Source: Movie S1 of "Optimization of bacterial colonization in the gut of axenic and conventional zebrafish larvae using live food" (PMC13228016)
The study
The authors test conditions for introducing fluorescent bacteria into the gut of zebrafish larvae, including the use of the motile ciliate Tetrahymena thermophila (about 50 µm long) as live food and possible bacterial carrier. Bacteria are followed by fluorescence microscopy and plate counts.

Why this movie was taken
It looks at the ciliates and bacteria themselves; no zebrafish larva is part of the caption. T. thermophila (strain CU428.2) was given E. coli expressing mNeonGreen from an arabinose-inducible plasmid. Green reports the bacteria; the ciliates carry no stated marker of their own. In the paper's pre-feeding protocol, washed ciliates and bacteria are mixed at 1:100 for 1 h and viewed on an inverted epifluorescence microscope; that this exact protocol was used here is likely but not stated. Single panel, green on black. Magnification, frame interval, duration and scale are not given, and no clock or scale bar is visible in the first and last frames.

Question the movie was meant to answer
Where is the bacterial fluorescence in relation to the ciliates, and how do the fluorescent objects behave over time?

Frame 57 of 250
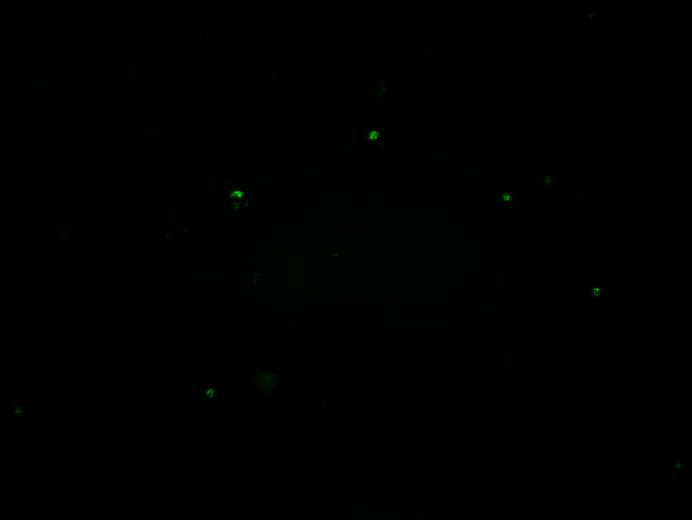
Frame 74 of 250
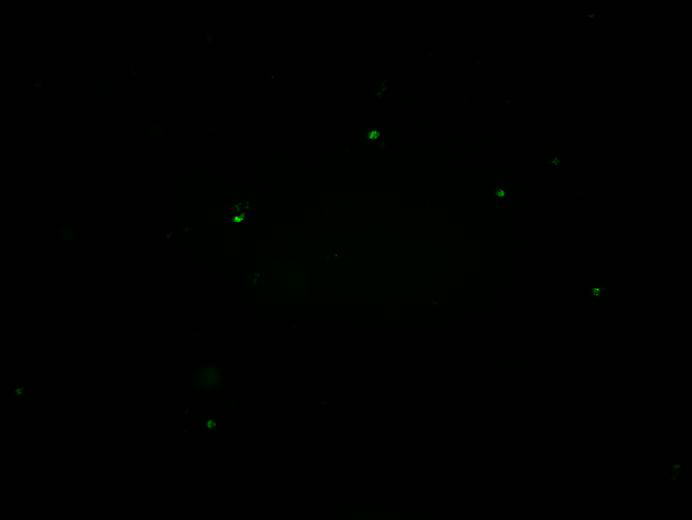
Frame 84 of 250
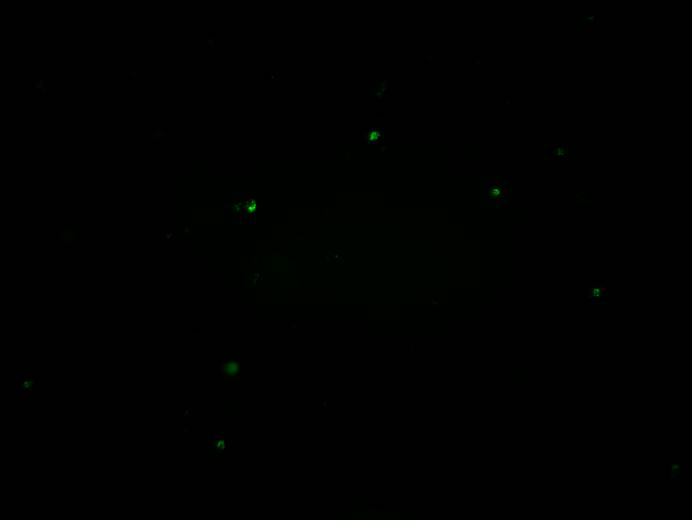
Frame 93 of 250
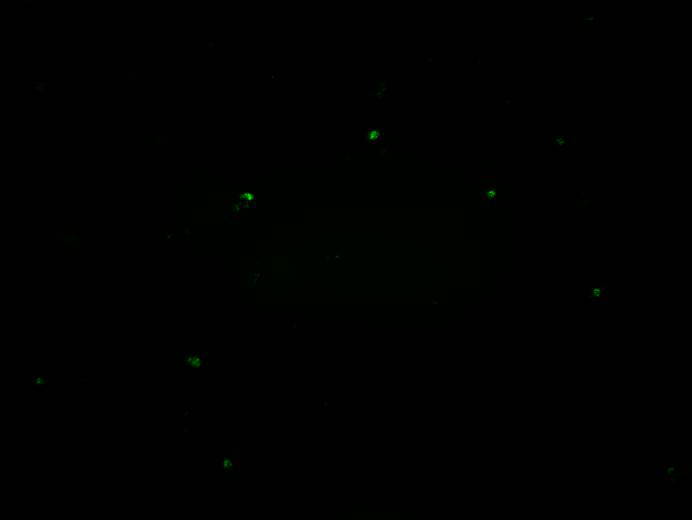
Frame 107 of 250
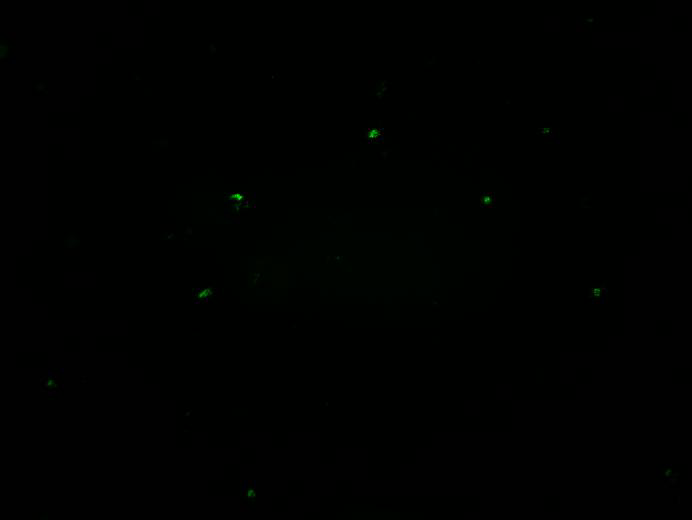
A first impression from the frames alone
The cell orbits the clump in the opposite sense to its own free-swimming curve. Seen: before contact the brightest cell curves clockwise (down, then left, frames 1-40). It circles the clump counterclockwise (above, left, below, right, above, frames 57-107). After leaving it again bends clockwise (down-left, left, then up-left, frames 125-193). Inference: the orbit is not its ordinary surface circling happening to enclose the clump. Something about the clump must reverse the turning bias, such as mechanical or hydrodynamic trapping, ciliary contact on one side, or active browsing. The bacterial arch stays on the same flank relative to heading, so the cell need not have flipped over. The notes described edge-following but did not compare handedness.

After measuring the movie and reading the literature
Ciliate circles bacterial clump against its swimming curve
In one encounter, a bacteria-filled Tetrahymena that had been curving clockwise met a small glowing clump, slowed down, crept about one and a third turns around it anticlockwise, then left and curved clockwise again; sliding along an obstacle on its left is the simplest, but untested, explanation.

What cannot be tested comes first. This is 1 of 1 encounters, by one of eight tracked objects, without brightfield, scale or inert controls. The cause of the orbit sense is therefore inferred.

The first reader's observation holds. On screen the brightest cell bends clockwise by 89 degrees before contact (radius about 107 px). It circles the clump counterclockwise through 363 degrees of heading in frames 55-107, and bends clockwise by 105 degrees after release. The main signs survive changes in smoothing. The orbit is a circle of 12 px radius, centred on the clump within about a pixel. The clockwise bend had mostly faded in the last ten frames before contact, and a slight counterclockwise bend appears near the frame edge.

The clump clearly matters. Speed more than halves on contact and recovers on leaving. The clump is shifted by about 4 px and rotated by about 30 degrees. The arch of bacteria is concave to the left of travel in 196 of 196 frames, against 0 of 196 in a mirrored control and mixed signs in five other objects. There is thus no sign that the cell rolled or flipped.

The claim that the clump must reverse a turning bias goes too far. Other objects turn mainly clockwise (G) or mainly counterclockwise (C, D, F), and D, F and G switch sense without visible contact. A swimmer sliding along something on its left must turn left whatever its background bend. The approach was almost head-on, and a 4 px shift over the top put the clump on the left. Why it shifted that way is not known.

Two findings weigh against a purely mechanical reading. Object G turned 375 degrees in an equally long window with no visible target, so tight turning also occurs spontaneously or around something unlabelled. The clump's signal fell 7% across the encounter while two other static objects did not fade. Feeding is possible, although reorientation could produce the same change.

Contact-guided sliding remains the best explanation. The nearest paper I opened shows Paramecium aligning with pillars, sliding along them and leaving tangentially. Ciliates also slide on walls, and Tetrahymena is reported trapped by air bubbles. What is left as new is one Tetrahymena making more than a full turn round a small clump against its own curve.

The source paper uses the movie only to show bacteria inside swimming ciliates. Its supplement and Figs 1, 5, 7 and 9 do not show this behaviour, and its other movie has no ciliates.

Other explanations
1. Active browsing or feeding on the clump (about 17%). For: slowing, long dwell, 1.3 turns. The clump's signal fell 7% across the encounter (1745 to 1618), while stationary cell E rose 13% and a second faint static object rose, so bleaching does not explain it. Against: a further 3% fell later with no visitor (1577), the clump was also reoriented, and its main spots persist. Uptake is neither shown nor excluded.
2. Spontaneous tight circling that happens to enclose the clump (about 10%). For: D circles counterclockwise at R 8 px and G clockwise at R 11-12 px, at 0.5-1.6 px/frame, with no visible target; G turned -375 deg in 53 frames. Against: A's loop starts at contact, is centred on the clump, moves it and ends on leaving; A's own free windows never exceed -102 deg, though there are only 4. Unlabelled obstacles inside the D and G loops cannot be excluded.
3. A clump-induced reversal of an intrinsic turning bias, the first reader's wording (about 3%). Against: turning sense is not fixed in this field. C, D and F turn mainly counterclockwise and G mainly clockwise, and D, F and G each show opposite intervals with no visible contact.
4. Drift, tracking or splicing artefact (<1%): excluded by stationary cells and duplicate checks.

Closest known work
Nearest: PMC10206458 (opened). Paramecium meeting pillars aligns on contact, slides along and leaves tangentially, mostly passively. Same: a ciliate following a convex obstacle with no visible avoiding reaction. Left as new: Tetrahymena, a clump near its own size, more than a full turn, and orbit sense opposite to free curvature, in one cell.
PMC6284593 (opened): Paramecium, compared with T. pyriformis, slides slowly on walls because cilia touching the wall stall. Differs: flat walls.
PMC3794946 (opened): T. thermophila slows at the water-air interface and was noted to be trapped by air bubbles. Differs: no orbit sense in the passages read.
PMC6422982 (opened): simulated hydrodynamic trapping around particles, citing sphere-bound orbits (Takagi 2014, Spagnolie 2015, not opened). Differs: bacteria-like swimmers.
PMC6336149 (opened): model circle swimmers that follow obstacle edges in the same sense as their free circling, the opposite of this case.
PMC5832702 (opened): T. thermophila turns and slows near a dead end, mostly by hydrodynamics.

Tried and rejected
- Replicates: no other tracked cell circles or approaches this clump.
- Impact side as a predictor of orbit sense: not decisive, because the approach was head-on within about 2 px.
- Clump consumption: a 7% fall not matched by other static objects, but confounded by reorientation. Left open.
- Null test: another object matched the orbit's total turning without a visible target, so turn magnitude alone is not evidence; centring, onset and clump displacement are.
- Failed runs: tracks from a check were not saved, so a check failed; redone in checks.
- No scale or frame interval, so only pixels and frames are given.

